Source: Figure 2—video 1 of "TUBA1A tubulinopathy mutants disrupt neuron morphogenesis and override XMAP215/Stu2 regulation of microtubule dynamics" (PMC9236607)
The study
The authors examine two patient-associated substitutions at valine 409 of TUBA1A, V409I and V409A, and compare them with wild type in mouse brain, cultured rat cortical neurons, budding yeast and purified tubulin.

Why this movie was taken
It belongs to the live imaging used to follow the behaviour of neurites over time. Primary cortical neurons from newborn rats were transfected with a plasmid co-expressing 6X-His-tagged TUBA1A and cytoplasmic GFP, and filmed after 2 days in culture (DIV2) at 37°C, 5% CO2. GFP fills the cell and shows its shape; it does not label microtubules. The movie is a single grey panel with dark signal on a light background. Neither the caption nor the frames say which TUBA1A version is expressed; the matching still figure shows a wild-type cell, so wild type is likely but not certain. Z-series covering 6 µm were taken every 30 s for 15 min; the printed clock runs from 00:00:00 to 00:15:00. No scale bar is visible.

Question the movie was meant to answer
How does the length of individual neurites change, if at all, over 15 min?

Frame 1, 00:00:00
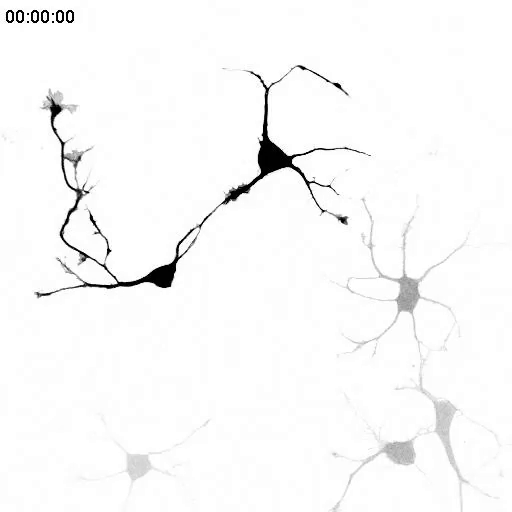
These cortical neurons, two days in culture, are still building the processes that will become axons and dendrites. In growing neurites generally, bundled microtubules support the shaft and carry material outward, while actin at the tip pushes out thin lamellipodia and filopodia. A neurite lengthens when microtubules advance behind an adhering growth cone, and shortens when actomyosin pulling or microtubule loss wins. Substitutions in α-tubulin could shift that balance, so the movie asks whether individual neurites gain or lose length over 15 minutes. Cytoplasmic GFP reports cell shape and local thickness; microtubules must be inferred.

Two strongly expressing neurons have several branched neurites each, and their processes meet or overlap between the cell bodies. The lower one sends out a long, winding process, possibly its future axon, that ends in a dense core with a thin, fringed veil, as expected of a spread growth cone. A side branch carries a second fan, so this cell has more than one potential growth site. The ruffled swelling along the upper neuron's process may be a travelling actin-rich wave or a growth cone lying on the shaft. Fainter multipolar neighbours contain less GFP, and probably less ectopic tubulin. One frame cannot tell which tips are advancing, pausing or retracting.

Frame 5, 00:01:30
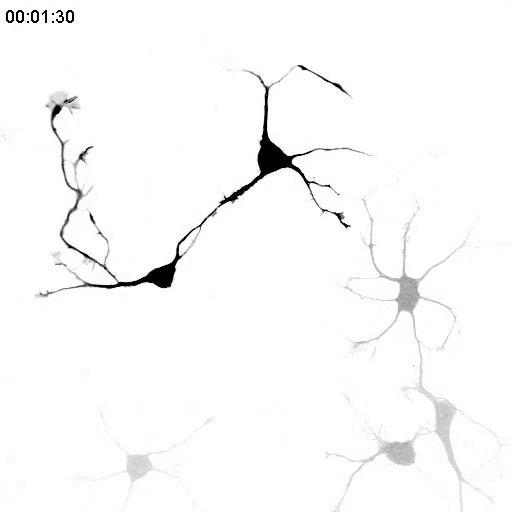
Over these 90 seconds the growth cones remodel quickly while most neurite shafts keep their length, so the tips are exploring more than advancing. The long process's cone folds its ragged veil into a narrow fan by 30 seconds, then spreads it again as a broad, smooth lamella with one thick ruffle, yet its dense core barely moves. Actin assembly, retrograde flow and membrane folding probably drive this, since all can act within tens of seconds without the microtubule shaft lengthening.

The side branch's fan does the opposite: it collapses into a narrow, spiky tip, but the branch itself stays, so this is veil loss rather than neurite retraction. A short neighbouring branch opens a small new veil. One lower branch of the upper neuron pushes a thin finger slightly outward, the clearest candidate for extension. The swelling on that neuron's process flattens its ruffles and shifts only slightly away from the cell body, too little to confirm a travelling wave.

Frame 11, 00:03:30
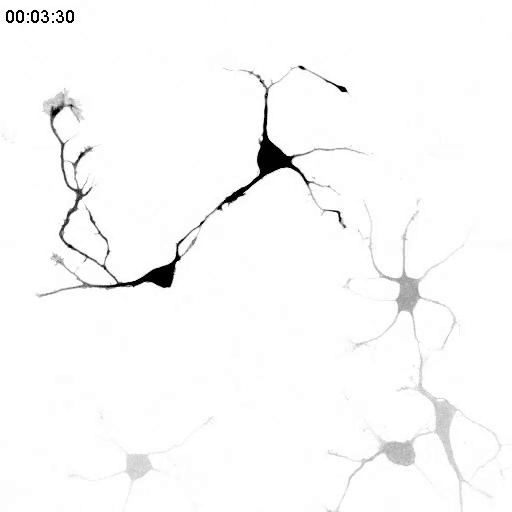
These neurons are mostly redistributing cytoplasm and actin-rich membrane among tips they already have, with little net growth. The long process's cone re-spreads its veil, spiky at 2:00 and swept sideways into an arm by 3:30, while its dense core stays put and bends toward that side. It may be testing a new direction, but no shaft has followed. Its side branch briefly reopens a small veil, then narrows again, and the shaft-side veil has already collapsed by 2:00.

The upper neuron's distal branch gathers its thick, spindle-shaped end into a compact bulb, and its tip pulls back by roughly a fifth of a cell-body width, mostly after 2:30. Actomyosin contraction is one possible cause; this may be the start of retraction. The lower branch I flagged as extending keeps the reach it had gained but goes no farther. Instead it bends into a right-angled corner by 3:30, as if one point were held by adhesion while the tip swung away.

The swelling flares into a spiky knob by 3:00, then smooths. Because the process thins abruptly beyond it, a growth cone crawling along the neighbour's neurite now looks more likely than a wave. Thin processes of several cells pale together while cell bodies do not, probably from focus, so paleness here is not lost volume.

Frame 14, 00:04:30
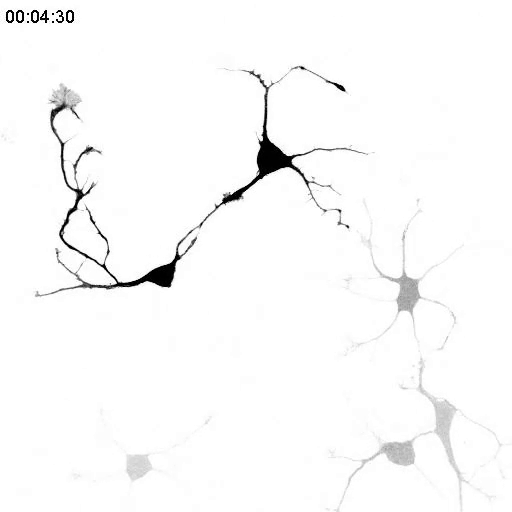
These neurons keep cycling actin-rich membrane through fixed sites, and shaft length still barely changes. The long process's cone gives up its sideways probe: its arm is absorbed into a rounded veil by 4:00, leaving a thin spike, and the veil becomes a compact, ribbed fan by 4:30. The ribs are probably actin bundles. The fan reaches slightly farther forward, but the dense core stays behind, so this is leading-edge protrusion without clear shaft growth.

A short branch near the lower cell body collapses its fan into a thin tip. By 4:00 a fine thread joins that branch to the long process beside it, where a spike had stood since the shaft veil collapsed. Two filopodia of the same cell have probably met, although a projection cannot prove contact. The long process's side branch opens a small veil, then pushes out a narrow finger.

On the upper neuron, the kinked lower branch adds a second bend near its tip and lengthens slightly along its path. It looks paler, but neighbouring thin neurites pale as much or more, so this does not show loss of volume. The bulbed distal branch barely retreats further. The swelling smooths, then ruffles again without net advance, so it may be a stationary growth site, not a crawling cone.

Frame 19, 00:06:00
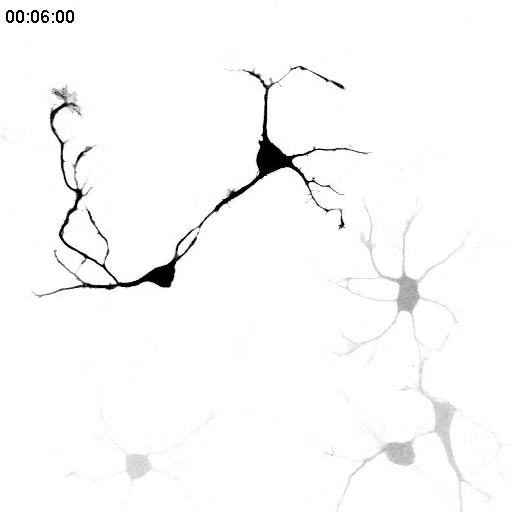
These neurons move cytoplasm within neurites they already have, and no shaft clearly lengthens. The long process's cone splits its fan into spiky lobes by 5:00, shrinks to a ragged veil by 5:30, then holds two uneven lobes. Meanwhile its dense core narrows into a curved band under the veil. Microtubules may be extending around that bend, the first hint of support following the membrane, but GFP could equally show cytoplasm squeezed sideways.

The side branch swings out a hooked finger at 5:30 and loses it by 6:00, while the short branch near the lower cell body opens and folds a fan again. Such probes last about as long as the frame interval. The thread between the short branch and the long process, in contrast, persists and thickens at its long-process end, so that contact is more stable than a probe.

The upper neuron's kinked branch loses its last bend and pulls in slightly, ending in a small spiky tip. Its distal bulb slims and its tip keeps drawing in, now about a third of a cell-body width short of its 1:30 reach, which restores retraction as the better reading. The shaft swelling spreads into a more even thickness and its leading end reaches slightly past its 3:30 position. Ruffles appear first at its far end, then nearer the cell body, so local membrane activity and slow creeping remain possible together.

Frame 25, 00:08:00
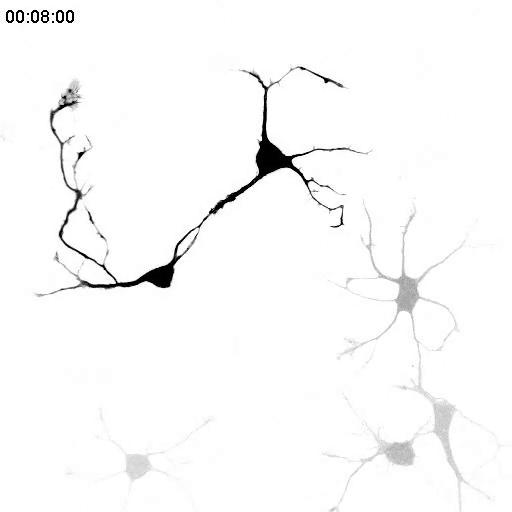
The neurons still shift cytoplasm and membrane along neurites whose reach mostly changes little, so thickness remains a poor guide to growth. The upper neuron's distal branch shows this best: its thickest point moves back along the shaft by 6:30, leaving a thinner end that reaches about as far at 8:00 as at 6:00. The long process's side branch opens a small fan at 6:30, stretches into a slim spindle by 7:30, then gathers into a dense wedge with a kinked thread beyond it. Actomyosin contraction may be pulling its contents back while an adhesion holds the thread, possibly an early retraction.

The long process's cone merges its lobes into a ribbed fan and pushes its edge about a third of a cell-body width forward by 7:30, its farthest reach so far. It then crumples the fan into a smaller, folded veil at 8:00. Its bent core persists but does not lengthen, so any microtubule support there has not yet become outgrowth.

The kinked branch loses its spiky tip and turns a thin hook sideways, probably another probe. The shaft swelling ruffles while its bulk and thick far end shift outward, the far end by perhaps a third of a cell-body width. Local ruffling alone would not displace it, so a crawling growth cone or a slow wave is again more likely.

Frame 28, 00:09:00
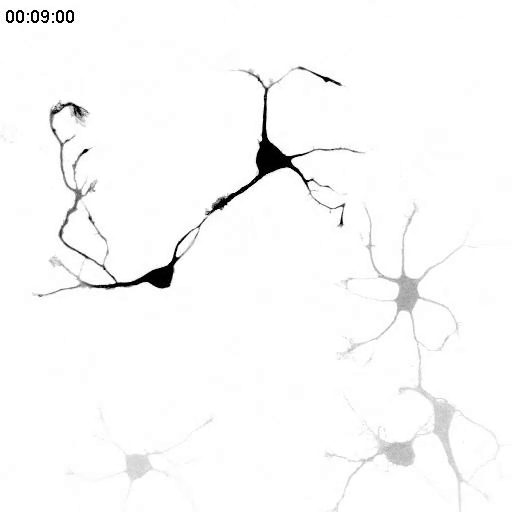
The long process's growth cone turns rather than advances, because the membrane that had spread beyond its bent core is lost and replaced on a new side. The cone flattens its veil into a ragged ridge along the core by 8:30. By 9:00 the core arches farther round and carries a ribbed fan facing partly back toward the cell body, with a separate ruffle at the bend. Contents have now followed the turn, modestly strengthening the idea that microtubules extend round it, though squeezed cytoplasm remains possible.

The side branch gives up its kinked thread, but its dense wedge stretches slightly outward into a slim tip, so my early-retraction reading now looks wrong: a probe was withdrawn and the branch stayed. The kinked branch similarly loses its hook and keeps a small foot.

The short branch near the lower cell body and a spur at the long process's branch node both open small fans. The shaft swelling compacts, then flares into ruffles without carrying its far end any farther, so its outward shift has paused while its membrane stays active.

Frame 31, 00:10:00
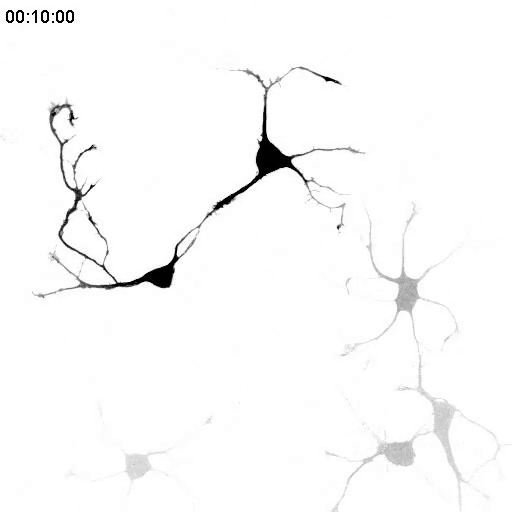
The long process's growth cone loses membrane on the side it had turned toward, so the turn has not become outgrowth. Its fan compacts by 9:30 and collapses into a short, spiky hook by 10:00, while small veils reopen at the bend. The curved core persists, so some internal support may remain, but the growth direction is unsettled.

The side branch gives up its dense wedge: its contents stretch outward by 9:30, then the shaft evens out and ends in a small spiky foot reaching slightly farther. The node spur's fan narrows to a finger. The kinked branch pushes out a slim finger at 9:30 and gathers it into a small bulb; its paler shaft tells little, because neighbouring thin neurites pale too.

The forked branch beside the kinked one, now reduced to a single tip, reaches farther by 10:00 as a very thin extension. It could be a filopodium or the start of neurite growth. On the upper neuron's unbranched neurite, a ruffled bulge appears in the outer half by 9:30, probably an actin-rich site like the shaft swelling, which smooths and ruffles again nearby.

A looping neurite of the fainter multipolar neighbour appears shorter by 10:00, but other thin, dim processes fade too, so retraction is uncertain.

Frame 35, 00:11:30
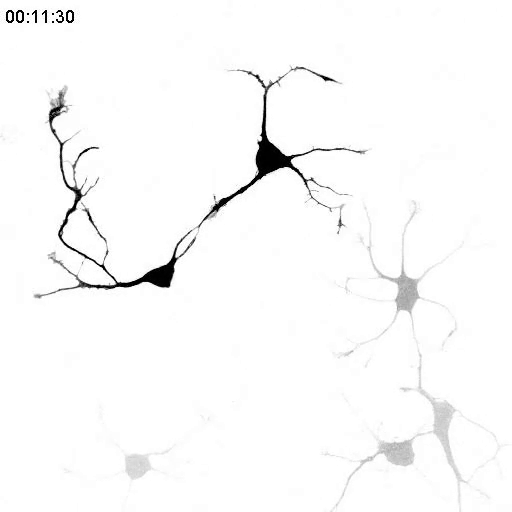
The long process's growth cone abandons its turn and redirects protrusion forward. Its short hook curls into a small loop by 10:30, and the loop shrinks as spikes and veil grow from the bend. By 11:30 the core is a compact knot carrying a ribbed fan that reaches well beyond the 10:00 edge. Losing the curved core weakens my idea of stable microtubule support around the bend. In other paused growth cones microtubules can form loops, but GFP cannot show whether any did here. The shaft has not visibly followed, so this is renewed leading-edge protrusion, not yet elongation.

The side branch draws its foot into a bulb, then spreads the contents into a slim tip with only slightly more reach. The shaft swelling moves its ruffles from one flank to both, without advancing further. On the upper neuron's unbranched neurite, the ruffled bulge slides toward the tip after 10:30, about a third of a cell-body width in one minute, much as a travelling actin wave would. The forked branch keeps and slightly extends its thin tip, so this is no longer a brief probe.

The faint multipolar neighbour's looping neurite can be traced again from 11:00, so its apparent shortening was probably dim signal, not retraction.

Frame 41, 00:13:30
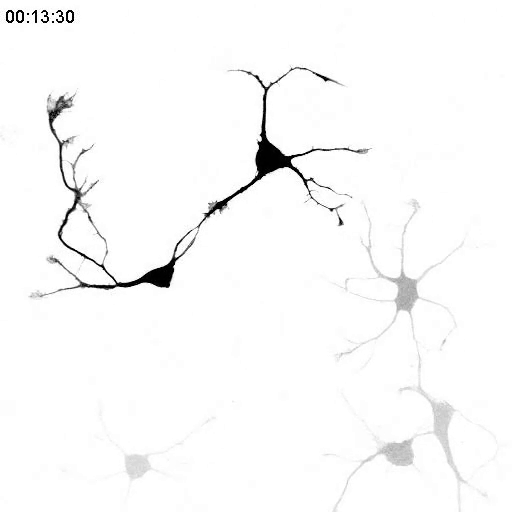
The long process's growth cone draws its contents forward into the fan it rebuilt, but the fan itself gains no ground. The separate core and veil merge by 12:30, the veil splits into two lobes with a long spike by 13:00, and a ribbed fan with dense material inside it remains at 13:30. In other neurons, growth cones fill with organelles and microtubules before a new shaft consolidates; this could be that filling step, or simply folded membrane. Its outer edge sits slightly behind its 11:30 reach, so my "renewed protrusion" has not become elongation.

The kinked branch gives up its corner. Its distal segment slides back along the shaft to the nearest branch point by 13:30, leaving the old corner as a side spur. The branch loses about a third of a cell-body width of path while its tip moves much less, so tension probably straightened it once an adhesion yielded, as tension moves axon junctions in other cultures (PMC5478281).

The side branch thins, kinks and pulls in slightly. A second spur, nearer the growth cone, turns its finger into a fan, and the thin branch's tip opens a veil that meets the node by 13:30. The lowest branch spreads a fan slightly outward, and the distal branch extends a hair-thin tip. The shaft swelling ruffles nearly in place. Sites gain and lose membrane independently, suggesting local control.

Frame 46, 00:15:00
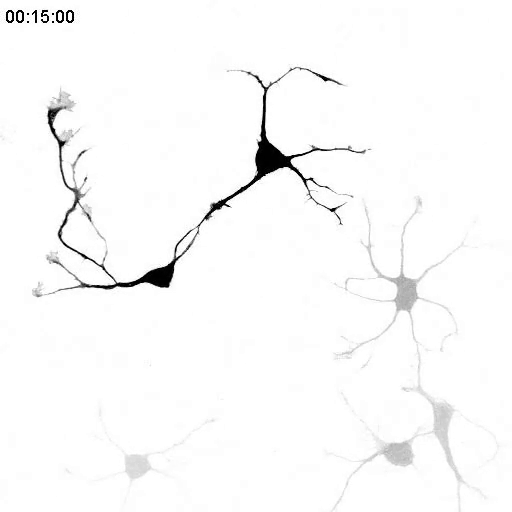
The long process's growth cone draws its dense contents back to its neck while its edge spreads forward, so the filling I suggested at 13:30 did not mature into new shaft. Dense material leaves the fan by 14:30, and at 15:00 a hooked core sits behind a thin, flat veil reaching only slightly farther. Folded membrane flattening out, or cytoplasm flowing back, would explain this.

The second spur also flattens its fan above a dense base, and the veil beside the branch node detaches and slips a little way along the thin branch, possibly a short-lived actin wave. The thread that had linked the short branch to the long process fades by 14:30 and is gone at 15:00, so that contact has probably released. The lowest branch swings its fan sideways and loses slight reach. The kinked branch now forks where its corner collapsed: the old corner stays as a spur, and the triangular foot thins while the path shortens only slightly more. The shaft swelling spreads, then compacts into spikes nearly in place.

Over 15 minutes, these neurons remodel tips vigorously but show little net length change in most neurites; the forked branch lengthens, and the distal branch ends shorter. One movie of unconfirmed genotype cannot reveal what TUBA1A substitutions change.

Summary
Cortical neurons at DIV2 extend neurites when membrane pushed out by actin at the tip becomes supported by microtubules behind it. Cytoplasmic GFP shows shape and volume here, so the roles of actin and microtubules are inferred. Thin processes also pale and recover together around 2:00–4:30 and 8:30–11:00 while cell bodies do not, probably from focus, so paleness alone is not retraction.

The tips remodelled within single 30 s intervals, while most shafts kept their reach. The long process's growth cone pushed its fan farthest forward at 7:30, turned along a bent core by 9:00, abandoned that turn by 10:00–11:30, and at 15:00 held a flat veil above a core close to its starting place. Neighbouring sites opened and closed fans independently, which suggests local control. A thread joined the short branch to the long process from 4:00 until about 14:30, far longer than a probe.

The upper neuron's shaft swelling crept outward by about half of that cell body's width over the movie, and the process behind it thinned to about half.

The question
Most neurites show little net length change over 15 minutes, with small, reversible movements at their tips. The long process ends near its 0:00 reach, the lowest branch gains a little as its tip fan spreads, and the side branch fluctuates.

There are exceptions in both directions. The forked branch beside the kinked one loses a tine early, then lengthens gradually by about half a cell-body width between 4:30 and 15:00. The upper neuron's distal branch shortens by up to half a cell-body width between 2:30 and about 11:00–12:30 and regains part of it. The kinked branch extends, forms a corner, then loses about a third of a cell-body width of path when the corner slides back to a branch point between 12:00 and 13:30; it ends with about its 0:00 length.

The movie answers partly: individual neurites can lengthen, shorten or hold, but without a scale or confirmed genotype it gives neither absolute rates nor an effect of any TUBA1A variant.

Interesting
1. Two swellings travel at different speeds. The ruffled bulge on the unbranched neurite moves toward the tip by about a third of a cell-body width within one to two minutes, and does so twice (10:30–12:00, 12:30–14:00). The shaft swelling needs the whole movie to move half a cell-body width. Actin waves in hippocampal neurites move about 2–3 µm/min (PMC5741660). The fast bulge could fit that if the cell body has an ordinary size; the slow one probably does not, and may be a growth cone crawling along the neighbour's neurite. I am confident of the movements, not of their causes. Labelling the two cells differently, with an F-actin probe, would separate these.

2. The long process's growth cone bends its core for minutes, then abandons the turn (6:00–11:30). Microtubules may enter the turn without being stabilised; squeezed cytoplasm is equally possible. Low confidence. Imaging EB3 comets and F-actin together, with low-dose nocodazole or taxol, would test this.

3. The kinked branch's corner collapses into a fork (12:00–15:00). In olfactory axon cultures, adhesion and tension together set where shaft junctions move (PMC5478281); here an adhesion probably yielded to tension. The lower neuron's thin branch, which firmly joins its own long process's node only by 13:30, also thins, but it begins thinning by about 6:30, so that contact is unlikely to be the trigger. Low confidence, because a projection can mimic contact. Unprojected z-stacks with a membrane marker, and blebbistatin to lower contraction, would test both.

